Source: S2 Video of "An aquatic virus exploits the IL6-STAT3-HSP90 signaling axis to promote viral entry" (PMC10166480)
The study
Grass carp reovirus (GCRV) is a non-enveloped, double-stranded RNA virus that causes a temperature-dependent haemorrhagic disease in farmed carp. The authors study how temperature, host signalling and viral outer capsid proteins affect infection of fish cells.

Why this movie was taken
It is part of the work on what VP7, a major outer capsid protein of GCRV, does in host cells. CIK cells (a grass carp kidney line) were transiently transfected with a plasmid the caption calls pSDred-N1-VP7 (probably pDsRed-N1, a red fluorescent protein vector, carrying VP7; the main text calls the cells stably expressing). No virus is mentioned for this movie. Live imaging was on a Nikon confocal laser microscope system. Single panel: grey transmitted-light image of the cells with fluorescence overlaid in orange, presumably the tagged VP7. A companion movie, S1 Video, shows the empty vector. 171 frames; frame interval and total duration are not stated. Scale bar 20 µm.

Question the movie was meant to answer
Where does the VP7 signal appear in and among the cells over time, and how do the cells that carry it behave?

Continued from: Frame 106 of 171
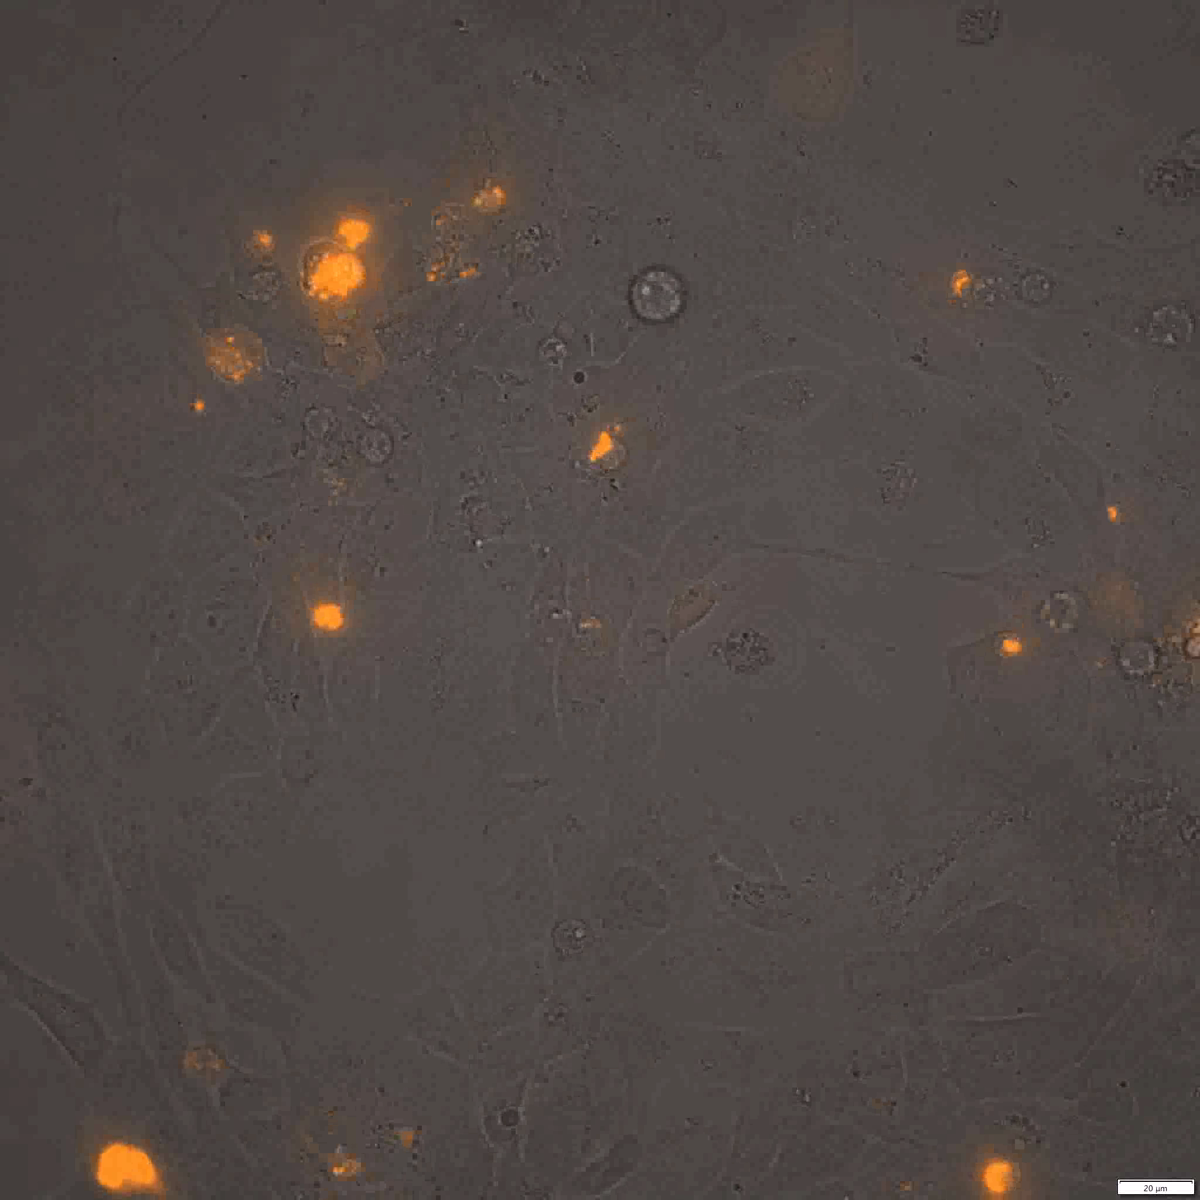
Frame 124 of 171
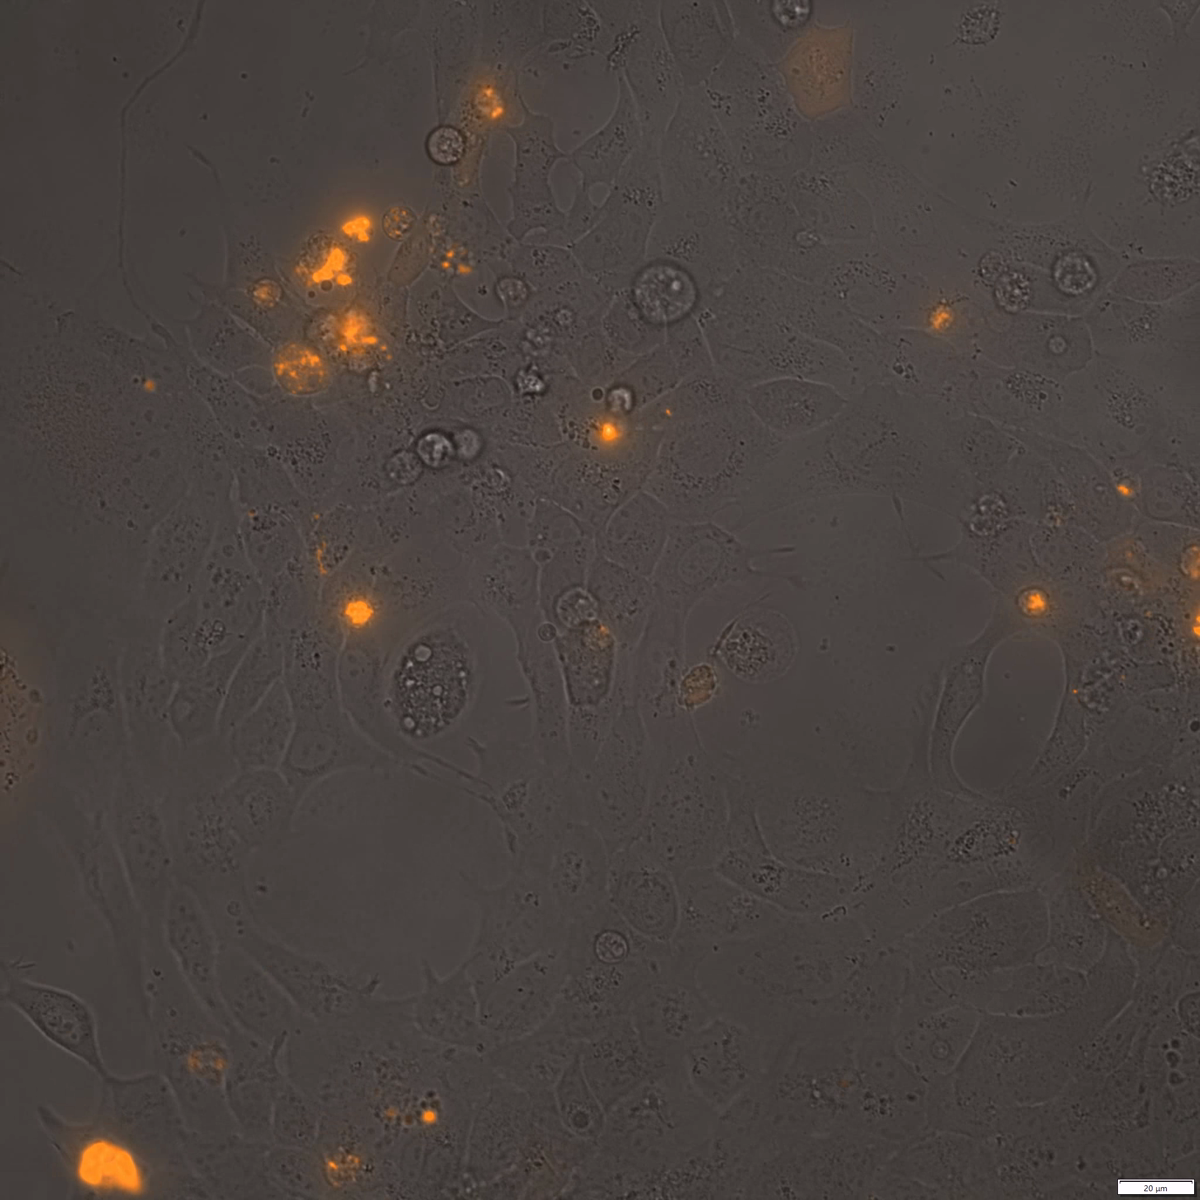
VP7-bearing cells in the main group are separating again. Of the bodies lying over the round cell, one stays in it, while another moves down within about one frame. Overlapping cells or an expelled fragment would fit. It arrives beside the spread cell below, which has itself lost its haze early in the interval and kept a cluster of bright granules, repeating the change seen in the cell alongside. The edge cell that had rounded becomes oval, then partly rounds again as it moves about 18 µm inward, so its collapse is partly reversible and it is probably alive.

Mid-sheet, VP7 packs into a compact body while the pale round body shifts around it. That body is therefore probably a separate unlabelled cell, not the granules' host.

Diffuse VP7 does not ensure survival: a hazy spindle cell withdraws its process and shrinks into a small, granular body at the very end, without clear VP7 granules. Yet a hazy polygonal cell stays spread, and new haze at the sheet's edge suggests late expression, though its cell may have moved in. A large vacuole-filled cell without visible VP7 also appears and persists, so stress remains nonspecific.

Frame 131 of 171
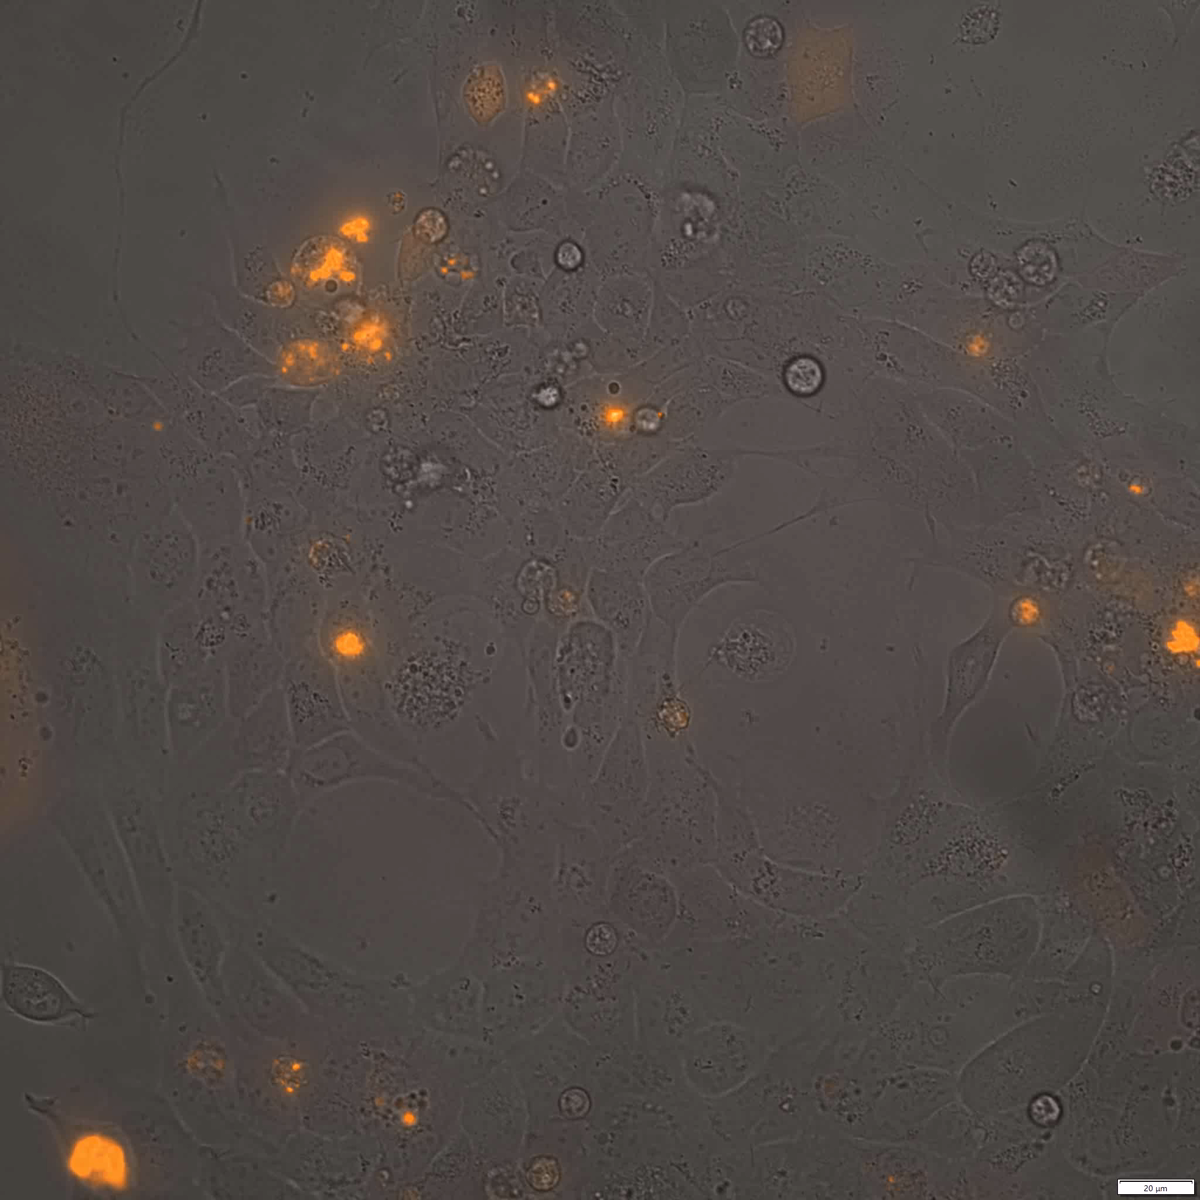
Breakdown now falls mainly on cells without visible VP7. The swollen cell, smooth through many frames, collapses within about two frames to a small blebbed remnant, fitting membrane failure after lost volume control. The vacuole-filled cell gives way to a granular patch. In a cluster of three round cells, one keeps its outline while the others blur into a pale mass, through breakdown or lifting out of focus. General culture or imaging stress is therefore likely, without excluding added VP7 toxicity.

The shrunken spindle cell, now a blebbing ball, shows brighter VP7 specks as the interval goes on, so here rounding comes before granules. Above the main group, a hazy VP7-bearing cell keeps a broad, spread shape, then contracts within about one frame into a speckled oval roughly 11 by 16 µm. Dark spots inside are probably vacuoles excluding VP7. Shrinkage alone could brighten its diffuse pool. A granule-bearing cell beside it shifts about 14 µm.

Near the lower edge, a cell carries its separate granules nearly 30 µm, mostly late in the interval. The main group's large granules persist in place, and the hazy polygonal cell stays spread, so expression is still compatible with survival.

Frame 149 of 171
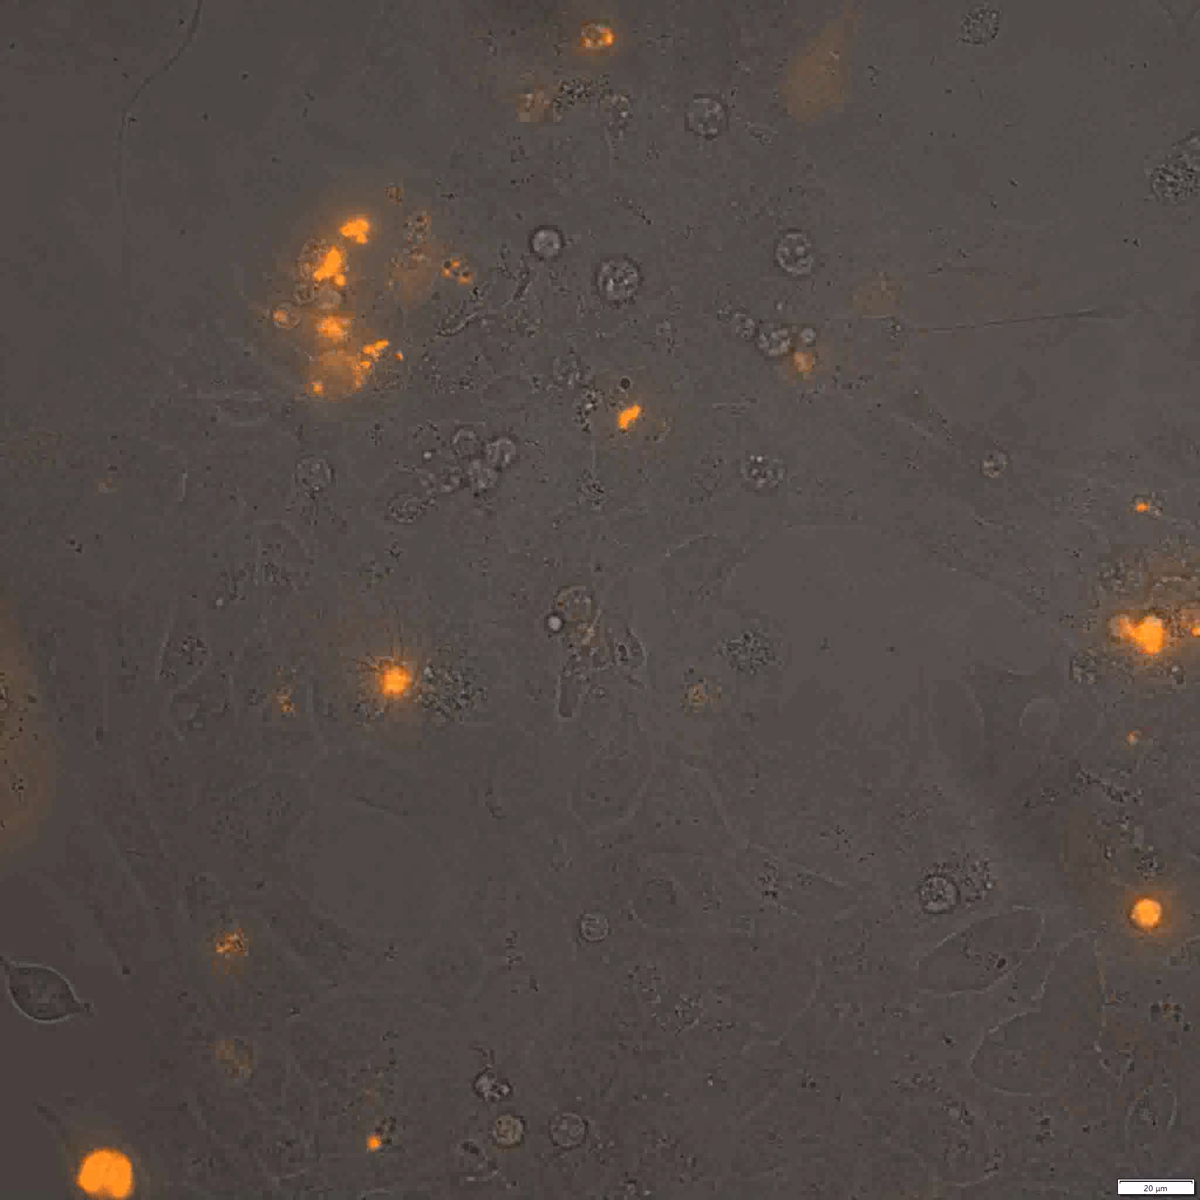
VP7-bearing cells near the far lower gap repeat the whole sequence quickly: a cell with barely detectable haze, or one just arriving, shows scattered granules, which brighten, draw together and pack into one mass in about nine frames. The resulting round body then travels about 30 µm in three frames, so packing came first and lost anchorage probably followed. Convergence of existing granules fits collapse or clustering better than fresh synthesis alone.

Another round VP7-bearing cell leaves the tip of an unlabelled process and drifts about 26 µm to the far-side cluster, mostly after the first six frames. Clusters therefore partly gather from cells made elsewhere.

Above the main group, the speckled oval wanders, then loses most of its haze, leaving a dim granular remnant, probably by leakage. Mid-sheet, the pale round body disappears while the VP7 mass stays, supporting two separate objects. Unlabelled cells still lose outlines, though softer focus contributes. The hazy polygonal cell narrows but remains spread.

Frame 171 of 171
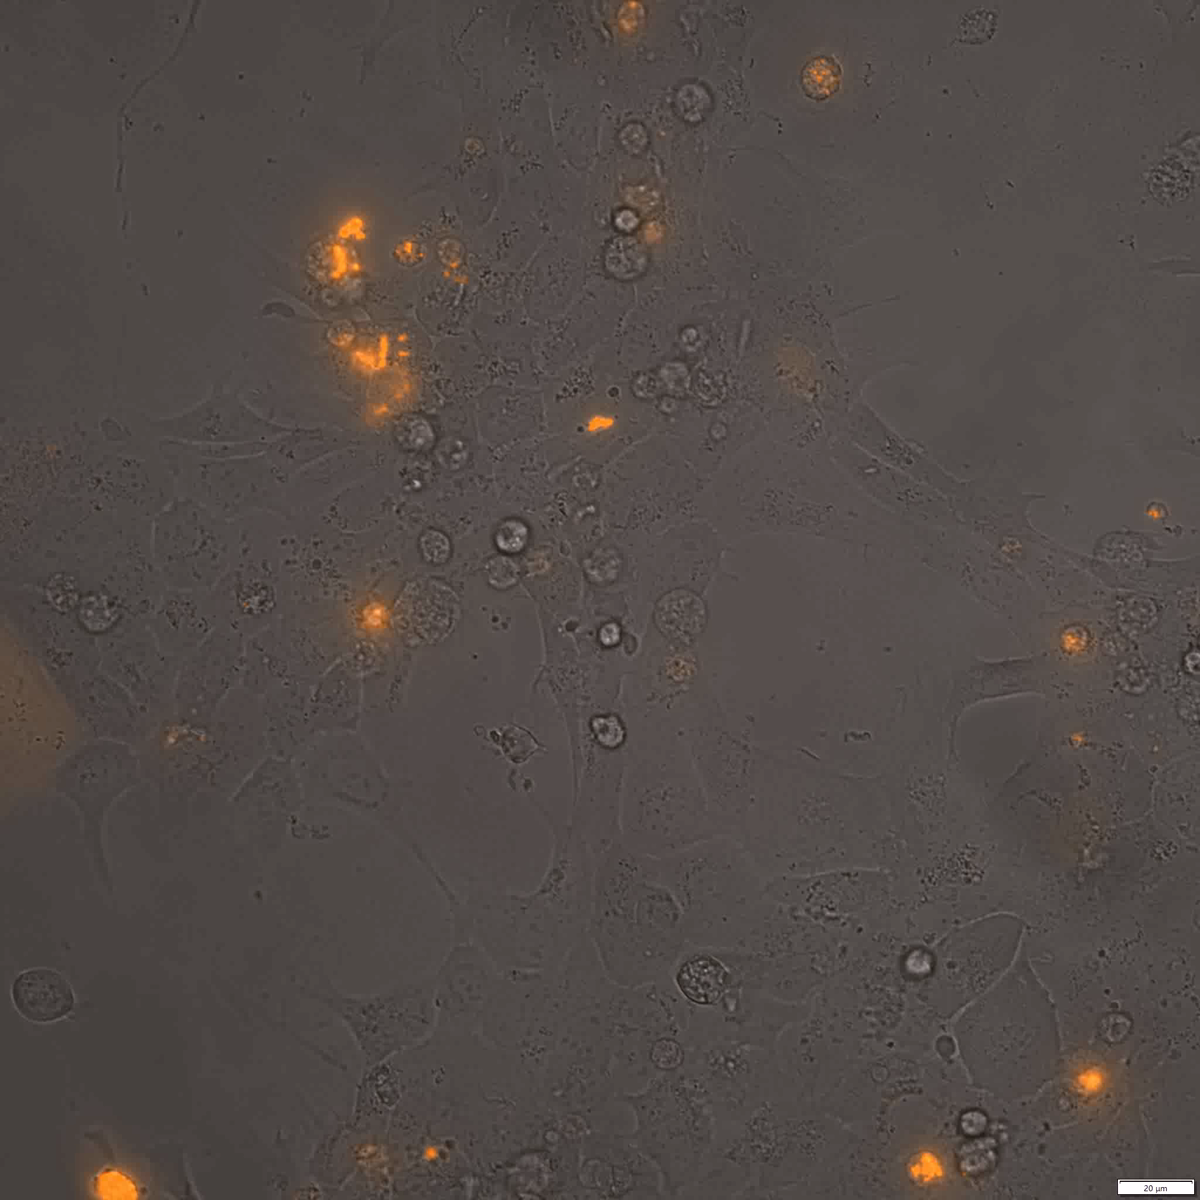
The longest-lasting hazy polygonal cell finally collapses. It stays broad at first, then contracts within a few frames into a round body about 11 µm wide, with VP7 granules appearing as it shrinks and blebs swelling briefly at its side. Its spread form therefore marked delay, not lasting tolerance as I implied. A smoothly hazy cell in the main group does the same: it rounds to about 11 µm almost at once, then VP7 granules brighten inside it. In both, granules come with or after shrinkage, so lost volume may concentrate VP7 past a threshold for clumping. DsRed alone stays smooth when a cell rounds in the empty-vector movie, so crowding the marker is not enough.

The bright round cell beside the lower gap ends about 45 µm away after an uneven path, and its VP7 loosens from a smooth mass into a smaller clump with surrounding haze, perhaps as the cell deteriorates, though focus changes too. The far-side cluster loses its brightest body through the field edge, while another labelled cell enters from below.

Unlabelled cells still round, including a vesicle-filled one within about three frames, while others remain spread. VP7 thus ends mostly in granules and compact masses, although a hazy cell at the near edge stays spread. Toxicity remains plausible, but deaths of unlabelled cells prevent a clear verdict.

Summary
CIK cells take up a plasmid, transcribe it and make tagged VP7, a GCRV outer capsid protein, without virus being reported. Times are frame numbers because the interval is not given. At frame 1, one cell holds VP7 granules and its neighbour a faint haze. By frame 13, separate cells are expressing, and in several the order is haze, then granules. In one cell (13–18) the haze falls to about half while total signal more than doubles, suggesting recruitment into assemblies or vesicles alongside continued production. Labelled cells round repeatedly from frames 18–28, and their granules often pack into compact masses, sometimes before rounding (45–48) and sometimes only with or after it (123–131, 153–161). Rounded cells then move across the sheet (50–75), and some later lose their outline or haze (75–149). The last long-lived hazy polygonal cell collapses between 151 and 158. Unlabelled cells also round, swell and disintegrate throughout, while others, including a hazy cell at the near edge, remain spread. General stress therefore accompanies any effect of VP7.

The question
The movie, read with the empty-vector control, answers where the signal goes. VP7 signal starts as haze in many cells and then gathers in bright granules and masses (frames 1–13, 63, 98, 171). In S1 Video DsRed alone fills cells smoothly even when very bright, and one labelled cell that rounds (78–82 of that movie) stays smooth, so the granules depend on VP7. Signal appears in scattered cells, fitting separate plasmid expression; some also moves between places inside rounded cells or small bodies (50–86), but transfer into another cell is not shown. Labelled cells often round and break down, yet some persist for long periods, unlabelled cells die too, and the control also contains rounded unlabelled cells. Whether VP7 adds to death, and which compartment holds the granules, therefore stays open; matched counts of labelled deaths and an organelle marker are needed.

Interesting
1. Untagged VP7 expressed alone in Vero cells was reported as diffuse (PMC4418822), and DsRed alone is diffuse here, yet the fusion makes granules. The tetrameric tag may cross-link VP7, or CIK cells, expression level or live imaging may matter. I am sure of the contrast with S1, unsure of the cause. A monomeric tag and antibody staining of untagged VP7 in CIK cells would test this.

2. A packed VP7 mass opens into rounded granules (frames 60–63), and the main group ends with some elongated, rod-like bodies (171). VP7 may form solid assemblies or fill vesicles that touch without merging. I am moderately sure of separate granules, less of rods. Photobleaching recovery, LAMP1 co-labelling and electron microscopy would test this.

3. Some cells lose haze but keep granules (98–112, 131–149), so VP7 may exist as a soluble pool that leaks and a retained pool. I am moderately sure, since focus and condensation contribute. A membrane-impermeant dye during imaging, with detergent fractionation, would test it.

4. Unlabelled cells swell, fill with vacuoles or rupture (44–45, 82–131), one of them just after touching a labelled cell that burst (79–85). This could reflect culture, transfection or light stress, expression below detection, or factors from dying neighbours. I am sure it occurs, unsure why. Untransfected and unilluminated controls, plus conditioned-medium transfer, would separate these.

